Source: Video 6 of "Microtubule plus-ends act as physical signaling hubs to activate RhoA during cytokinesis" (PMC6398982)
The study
The authors use live TIRF microscopy, which images only a thin layer next to the coverslip, to follow cytokinesis regulators in dividing Drosophila S2 cells. The cells are flattened on glass coated with concanavalin A.

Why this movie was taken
It is part of the basic description of Dm ECT2 (Pebble), an activator (GEF) of the small GTPase RhoA, which controls cortical contractility. No inhibitor or RNAi is mentioned for this movie. Cells co-express Dm ECT2-EGFP and Tag-RFP-T-α-tubulin (microtubules). Layout: top left, tubulin in grey; top right, Dm ECT2 in grey; bottom left, merge (tubulin red, Dm ECT2 green); bottom right, clock in min:s, running from 00:00 to 18:00. Frames are 5 s apart after anaphase onset; the earlier interval is not given for this movie, and it is not stated which event the clock's zero marks. Scale bar 5 µm. Parts of neighbouring cells are visible at the edges.

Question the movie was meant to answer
Where is Dm ECT2 as the cell divides, does its distribution change over time, and how does it relate to the microtubules?

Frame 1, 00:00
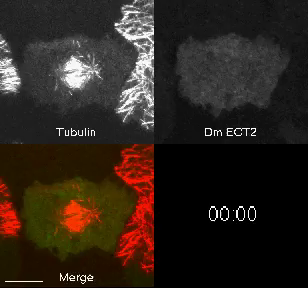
This Drosophila S2 cell is in mitosis and has not yet begun to divide in two. Its microtubules are gathered into a compact spindle about 5 µm across, with a small aster fanning out from one side, and there is no sign of pole separation, a midzone or a furrow. That suggests metaphase or shortly before anaphase, although chromosomes are unlabelled and TIRF shows only the part of the spindle nearest the glass. The neighbours' dense microtubule arrays look like those of interphase cells.

Dm ECT2 is spread faintly and almost evenly over the cell's adherent footprint, with no enrichment on the spindle, the astral microtubules or an equatorial band of cortex. This probably represents a mostly cytoplasmic pool, perhaps with some weakly membrane-bound protein.

In other work, high Cdk1 activity restrains ECT2 before anaphase. As Cdk1 falls, centralspindlin on midzone and astral microtubule plus ends helps bring ECT2 to the equatorial membrane. There it loads RhoA with GTP, and RhoA drives formin-based actin assembly and myosin II contraction. The movie asks whether Dm ECT2 leaves this uniform state at anaphase, and whether it gathers on microtubule tips, on the cortex they contact, or on both.

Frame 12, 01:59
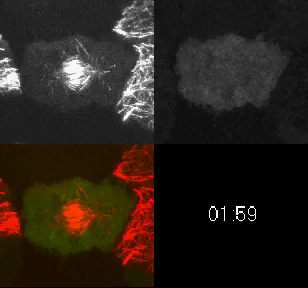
The cell is still held before anaphase: over these two minutes its spindle keeps its length and compact shape, with no pole separation and no midzone. A steady spindle like this is far from static inside. In other work, spindle microtubules turn over and flux toward the poles while the spindle's length stays constant. Here the turnover shows in the asters, where the individual microtubules near the glass differ at each roughly 30 s sample. By 01:59 a few long ones reach well out toward the cortex, which fits dynamic instability, although some may simply be moving in or out of the thin TIRF layer.

Dm ECT2 stays evenly spread and does not collect on these astral microtubules, at their tips or on the nearby cortex. So the presence of microtubules near the cortex is not enough at this stage to concentrate Dm ECT2. Probably Cdk1 is still high, keeping both the GEF and its microtubule-borne partners inactive, but this movie does not measure Cdk1.

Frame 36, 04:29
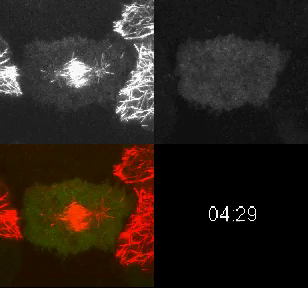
The cell is still held in its metaphase-like state, and Dm ECT2 has not responded. Through 03:27 the spindle stays a compact diamond while its astral microtubules keep turning over. By 04:29 one aster is a distinct star set slightly further out, with only sparse microtubules linking it to the dense central array. That alone does not show anaphase: the array with its links is about 6.5 µm long at both 03:27 and 04:29, no midzone opens, and the opposite pole is poorly resolved. More probably a centrosome tilts into the TIRF layer, or its fibres thin for a moment as they turn over, so that its aster stands out from the spindle. Pole separation would need sustained elongation, and the chromosomes that would settle the stage are unlabelled.

Dm ECT2 remains even across the footprint, with no signal on the astral microtubules or their tips, and the cell outline shows no furrow. The trigger that releases Dm ECT2 has therefore probably not fired. In other work that trigger is the fall in Cdk1 activity.

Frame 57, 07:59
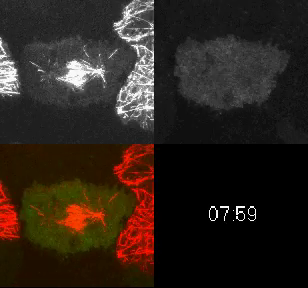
The cell is still waiting in a metaphase-like state. The distinct aster stays about as far from the dense central array as it was three and a half minutes ago, and that array neither lengthens steadily nor opens into a midzone. Anaphase sliding would have pushed the poles apart by now. The aster probably marks a pole that was already there, its links to the spindle appearing sparse or thick as microtubules turn over and move within the TIRF layer.

The asters keep remodelling: their microtubules change between samples, and by 07:59 several long segments lie well out toward the cortex on both sides. These could be an early sign of the longer, more stable astral microtubules known from anaphase, but similar ones came and went earlier.

Dm ECT2 remains evenly spread and no brighter than at the start, with none gathered on these microtubules or at the equator, so the trigger has probably not fired.

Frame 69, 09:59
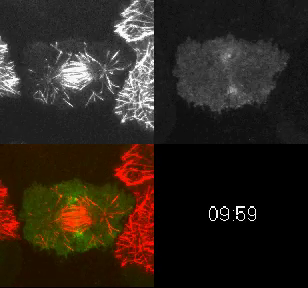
The cell has now entered anaphase, and within about 30 s Dm ECT2 leaves its uniform state and gathers at the equator. The spindle is still compact at 08:29. By 09:29 both asters have extended, and by 09:59 the dense array has opened into parallel bundles between two separated asters, as expected when interpolar microtubules slide apart and begin to be cross-linked. The longer, more numerous astral microtubules fit a fall in Cdk1 activity, which is not measured here.

Dm ECT2 changes in two steps. By 09:29 it is still even, but the footprint away from the equator is about 15% brighter than at 07:59. This could be weak, general membrane binding, as in human cells, where ECT2 binds the whole cell periphery at anaphase before it concentrates at the equator (PMC5177604). It could also be the cell settling closer to the glass. By 09:59 two patches flank the spindle, at more than twice the surrounding level, with little signal on the central bundles. They sit inside the cell edge, so they probably mark equatorial membrane near the glass. Astral microtubules end nearby, consistent with delivery or activation by centralspindlin at their plus ends, but tip binding is not resolved. The outline shows no furrow yet, so recruitment precedes visible contraction.

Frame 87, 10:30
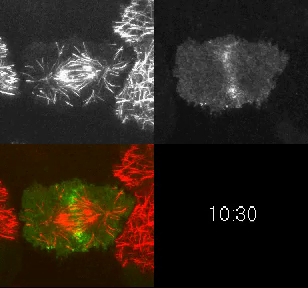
The cell is joining its two equatorial Dm ECT2 patches into one continuous band, as its spindle array lengthens in anaphase. The patches strengthen first, then from about 10:20 Dm ECT2 fills the gap between them across the spindle's middle. The central array becomes about a quarter longer, and its microtubule signal thins at the equator and concentrates in two halves. This fits half-spindles moving apart with interpolar bundles left between them. The new Dm ECT2 there may be on equatorial membrane beneath the midzone, on its bundles, or both.

Dm ECT2 also starts to collect where single astral microtubules touch the cell margin, away from the equator. One microtubule reaches the margin at about 10:10 and stays; a Dm ECT2 spot brightens just at its end from about 10:20. Contact comes first, so the tip probably brings or activates the factors that hold Dm ECT2 on the membrane, as expected if centralspindlin sits on these plus ends. The signal does not line the microtubule's side. The outline still lacks a clear furrow, so any RhoA activation has not yet produced visible ingression.

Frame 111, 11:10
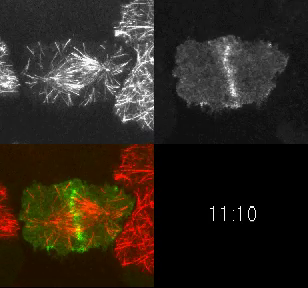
The cell is focusing its equatorial Dm ECT2 into a narrow, continuous line. The two broad patches merge by about 10:40, and the band then sharpens until it crosses nearly the whole footprint by 11:10. The line lies almost perpendicular to the axis between the asters, so the spindle probably sets its position. It runs past the midzone on both sides, which favours equatorial membrane over bundle binding alone. In other work, centralspindlin clustering and RhoA feedback help restrict such zones; which acts here is untested.

The asters stay about equally far apart, while the dense array spreads toward them and its central bundles loosen. This suggests poleward shortening of kinetochore fibres and microtubule rearrangement more than pole separation.

A second marginal spot shows what a microtubule tip can do. An astral microtubule running along the edge has its end there from about 10:25; Dm ECT2 becomes visible at that end by about 10:45 and keeps rising to 11:10, as the microtubule begins to withdraw. The delay suggests that the tip seeds a local site on the membrane rather than carrying a preformed load, although a membrane fold could add to the brightness. There is still no clear furrow.

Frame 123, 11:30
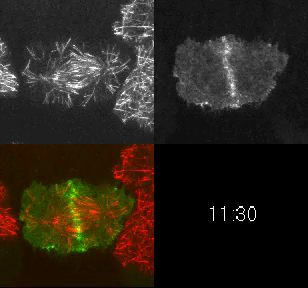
The cell is holding its equatorial Dm ECT2 line in place while the spindle behind it reorganises. Over these 20 s the line neither shifts nor broadens appreciably, and it now runs close to both opposite margins of the footprint. A zone that stays this narrow must keep any diffusing Dm ECT2 from spreading, probably by continual binding and release at the equatorial membrane, though turnover is not measured here.

The spindle loses its dense convergence near one pole and becomes a looser set of roughly parallel bundles, some crossing the equator, while the asters stay about equally far apart. This fits kinetochore fibres shortening and interpolar bundles persisting as the midzone matures, although some of the dimming could be bleaching or movement out of the TIRF layer. Dm ECT2 overlaps these bundles only where the line crosses them and does not extend along them, which again favours a membrane pool.

The outline still shows no clear furrow, about 90 s after the first Dm ECT2 patches appeared.

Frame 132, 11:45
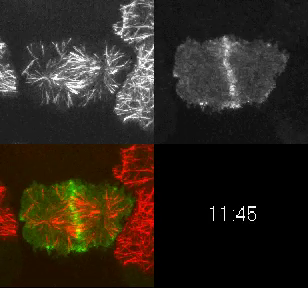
The cell keeps its Dm ECT2 line at the equator, with no visible furrow, while its asters go on remodelling. The line stays narrow and in place despite brief changes in contrast, so whatever maintains the zone is steady even as the microtubules around it change. Dm ECT2 still does not spread along the central bundles that meet or cross the line.

At one pole, the aster is now set apart from the central array by a dim gap, with microtubules radiating around a dark centre. Its centrosome probably lies above the TIRF layer, with only the outer microtubules reaching down to the glass. At the other pole, bundles still converge. Tubulin also looks brighter and sharper in the neighbours, so the apparent gain in microtubules is probably mostly a focus change.

The Dm ECT2 spots at the margin stay put for 15 s, which argues against their riding on actively growing tips, although stalled tips or membrane folds remain possible.

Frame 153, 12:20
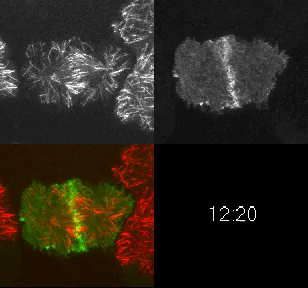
The cell keeps its Dm ECT2 zone at the equator while its midzone condenses beneath it. Dm ECT2 in the band changes by less than about 5% overall, with a small gain toward one margin, so over these 35 s the zone is mainly being maintained.

The broad central array thins in the middle and leaves two prominent sets of bundles. One set straddles the band and the other runs from it toward a pole, while the links to the opposite aster weaken. This fits interpolar microtubules being bundled as others depolymerise, though the neighbours also dim by 12:20, so some loss is focus or bleaching. Dm ECT2 still overlaps the bundles only where they cross the band.

The aster that had a dark centre at 11:45 regains converging bundles by about 12:00, at nearly the same distance from the other pole, so that gap was not a lasting detachment.

The marginal Dm ECT2 spots now part ways. The one whose microtubule withdrew near 11:15 outlasts it by most of a minute, then fades from about 12:05. Another, still touched by microtubule ends, stays bright. So Dm ECT2 at such a site is not simply cargo on a tip, yet continued contact probably helps to sustain it. The outline dips slightly beside the band, but its ends have not clearly moved inward, so ingression is not established.

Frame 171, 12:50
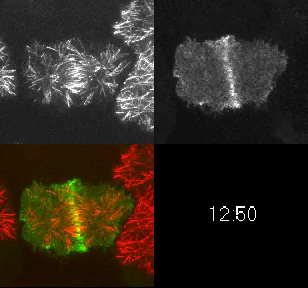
The cell is finishing its change from a pole-linked spindle to a free-standing midzone centred on the Dm ECT2 band, and it is adding Dm ECT2 to that band again. At 12:20 many bundles still converged on one pole. By 12:50 those links have thinned, and the two sets of bundles have become one compact stack of short, parallel bundles straddling the band, with dim gaps between it and both asters. This fits antiparallel overlaps being cross-linked while microtubules nearer the poles depolymerise. The gaps may hold the separated chromosomes, which are unlabelled. The neighbours stay bright, so focus loss alone would not explain the weakened links.

Dm ECT2 rises by roughly a fifth over the stack and at both ends of the narrow band, while the rest of the footprint gains less, so recruitment near the glass is not yet at steady state. The band still reaches beyond the stack toward both margins, where no midzone bundles lie, and so mainly reports equatorial membrane. Its ends have not moved inward, so ingression is still not evident about three minutes after the first patches.

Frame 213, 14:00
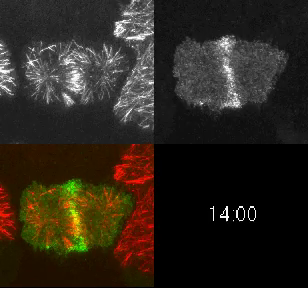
The cell is consolidating its midzone and building up Dm ECT2 both over it and at the two ends of the equatorial band, where a furrow would begin. The midzone becomes a short, dense stack as most remaining links to the asters thin, and both asters now radiate as separate stars. This supports the 12:50 reading: cross-linked overlaps persist while microtubules outside them turn over.

Dm ECT2 stays a line about 0.9 µm wide across the stack but spreads near both margins into patches about 1.5 µm wide. All three places gain by about 13:30 and then level off, whereas a stretch between the stack and one margin weakens, so the line is becoming three linked zones. Beside one patch, a fan of microtubules brightens and persists for over a minute while other astral microtubules change, so it is probably bundled or stabilised. Such microtubules may deliver or activate Dm ECT2 at the membrane, but the other patch grows without an equally prominent fan. Membrane folding could also brighten these ends. They have not moved inward, so ingression near the glass is still not evident.

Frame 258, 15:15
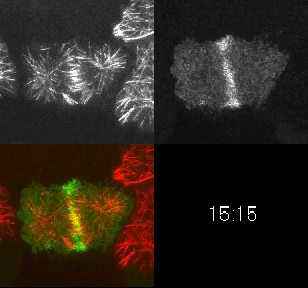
The cell keeps its midzone and Dm ECT2 band in place while microtubules from both sides converge on one end of the band. There, the bundled fan noted at 14:00 persists, and a fainter fan on the opposite side sharpens by about 14:25 to 14:35. The two form a V that points toward the Dm ECT2 patch at the margin. They could be equatorial astral microtubules stabilised by centralspindlin, helping keep RhoA activation local. But neither fan is joined to an aster in this thin layer, so they may instead arise away from the centrosomes, like the separate fans whose tips carry centralspindlin in another cell of this study. The cortex may also have gathered them, since Dm ECT2 was there first.

The midzone stays a compact stack while both asters keep remodelling, which again suggests that cross-linked overlaps outlast astral microtubules. One aster gains a sharper focus, and a bundle reconnects it to the stack by 15:15, so the links are not simply lost for good.

After about 14:40 both end patches lose roughly 15% of their Dm ECT2, while the signal over the stack holds, so the ends are maintained separately from the middle. Their outer edges have not clearly moved inward, so there is still no clear ingression near the glass, where adhesion to concanavalin A may resist it.

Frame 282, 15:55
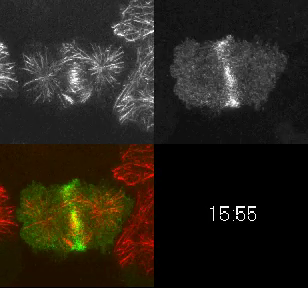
The cell keeps its midzone and equatorial Dm ECT2 zone in place while astral microtubules near the stack rearrange. The straight bundle that joined one aster to the stack at 15:15 gives way by about 15:35 to long, curved microtubules arching past the stack's end between the two asters. These could be astral microtubules growing into the opposite half and bending, or overlapping microtubules from both poles; polarity is not visible. The stack itself stays compact and looks slightly narrower, which fits overlap tightening, although the neighbours also dim. The V at the opposite end persists, one arm stronger.

Dm ECT2 is now uneven along its line: it is strongest over the stack and at the patch by the V, and weaker where the arch crosses. The end beyond the arch loses about a fifth of its excess signal in these 40 s while the stack keeps its own, so bleaching alone is not the reason. Some may therefore sit on midzone bundles as well as on membrane. None follows the arch, so microtubules crossing the equator do not by themselves recruit Dm ECT2 along their length. The footprint at the equator is only about 0.1 µm narrower, too little to call ingression.

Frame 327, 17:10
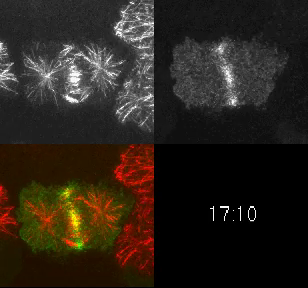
The cell is losing Dm ECT2 from the ends of its equatorial band while keeping it over the midzone, and its equator has begun to narrow. The signal over the stack holds or rises slightly, but the end patches lose about a quarter to a third of their excess. The enriched line shortens by about 0.7 µm, mostly at one margin. Overall bleaching or defocus would have dimmed the middle too, so this is probably real release or withdrawal from the margins. Over the same time the footprint at the equator narrows by roughly 0.3 to 0.4 µm while both halves keep their width, which fits an early, shallow furrow, although the edge could also be lifting off the glass.

Bundles form at both ends as this happens. Near one margin, the stronger arm of the V swings from steep to shallow between about 16:20 and 16:55, and by 17:10 it crosses the equator as a curved bundle just inside the Dm ECT2 patch. Near the opposite margin, short bundles brighten and partly overlap the other patch, while the arch thins. Microtubules may be captured into antiparallel overlaps, or pressed together by the furrow.

The midzone's dense core shortens along the equator from about 16:45, and the asters come about 0.5 µm closer together, consistent with compaction, though a tilt of the centrosomes could look similar.

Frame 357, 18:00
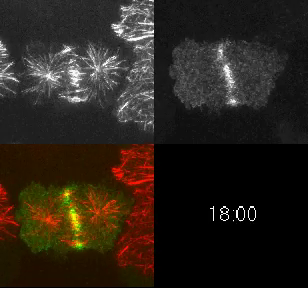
The cell is forming a shallow furrow near the glass while its Dm ECT2 becomes concentrated over the midzone. By 18:00 the equatorial footprint is about 0.3 µm narrower than at 17:10 and about 1 µm (10%) narrower than at 14:00, mostly at one margin, whereas both halves keep their width. That pattern fits slight ingression better than general retraction, although lifting of the edge off the glass could contribute.

Dm ECT2 stays strong over the stack and continues to fall at both ends, which now hold well under half of what the stack holds. In the study's own movies the reporter of active RhoA also reaches the midzone later than the cortex, so this may be a normal late stage. Near the newer stack its patch still sits just outside the bundles, again supporting a membrane pool, while the growing share over the midzone leaves bundle binding possible.

The curved bundle near one margin loosens into several strands by about 17:35, and by 18:00 these form a flatter stack roughly parallel to the midzone bundles. This fits microtubules from both halves being cross-linked into antiparallel overlaps, although polarity is not visible. The asters end slightly closer together. Division is not completed when the movie ends, about eight minutes after recruitment.

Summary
Before anaphase, the cell keeps a compact spindle with dynamic astral microtubules, while Dm ECT2 stays uniform from 00:00 to 09:29, its footprint brightening about 15% near the end. By 09:59 the spindle is opening and Dm ECT2 gathers in two patches flanking it. These join by about 10:40 and sharpen into a line across the equator by 11:10. From 10:20, small Dm ECT2 spots also form at the margin where astral microtubule ends touch it. The spindle becomes a compact midzone between two asters (12:50 to 14:00), and the line gains Dm ECT2 until about 13:30. From about 14:40 its ends fade while the part over the midzone holds, and further bundles form near both ends by 18:00.

In other work, falling Cdk1 activity lets ECT2 bind the plasma membrane (PMC5177604, human cells) and lets centralspindlin concentrate and activate it, which switches on RhoA and hence actomyosin contraction; none of these was imaged here. Between 14:00 and 18:00 the equatorial footprint narrows by about 1 µm (10%), mostly at one margin, while both halves keep their width. Slight late ingression is therefore likely, although lifting of the cell edge off the glass could contribute. Division is not completed.

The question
The movie answers this largely. The distribution clearly changes: Dm ECT2 is uniform at 00:00, in two equatorial patches at 09:59, a continuous line at 11:45, and concentrated over the midzone at 18:00. The line forms across the spindle axis, so the spindle probably positions it. At 11:45 and 14:00 it extends beyond the midzone to both margins, which favours equatorial membrane, and it overlaps midzone microtubules where they cross. Away from the equator, Dm ECT2 appears at the margin after a microtubule end arrives (contact at 10:10 and 10:25, signal from 10:20 and 10:45). It stays at that place, and at one site it outlasts the microtubule. Microtubule ends on the cortex are thus associated with local Dm ECT2, but it does not travel with moving tips here. With no perturbation, the movie cannot show that microtubules cause recruitment, nor whether Dm ECT2 binds them directly.

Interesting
1. Dm ECT2 starts at two sites flanking the spindle and fills the middle later (09:59 to 10:40). Astral microtubules may deliver the first signal, or the dense spindle may limit access to the membrane. The order is clear, its cause is not. Imaging a plus-end marker and centralspindlin with Dm ECT2, and locally ablating one aster, could test this.

2. The marginal spots away from the equator form at microtubule ends and are gone by the end, one from about 12:05, the longest-lived by about 16:40. In the study's movie of Dm MKLP1 (a centralspindlin subunit), tip spots likewise appear around the whole margin and then survive only near the equator. So the spots are probably early tip-seeded signalling sites that are later cleared, though membrane folds could brighten them. A membrane marker and an active-RhoA sensor would test this.

3. Dm ECT2 leaves the ends of the line (14:40 to 18:00) while microtubule bundles build there and the midzone signal holds. The timing is fairly certain. Whether the cortex releases Dm ECT2 to the midzone, or each pool changes alone, is a guess. Photoconverting Dm ECT2 at one end, and depleting centralspindlin, could test it.

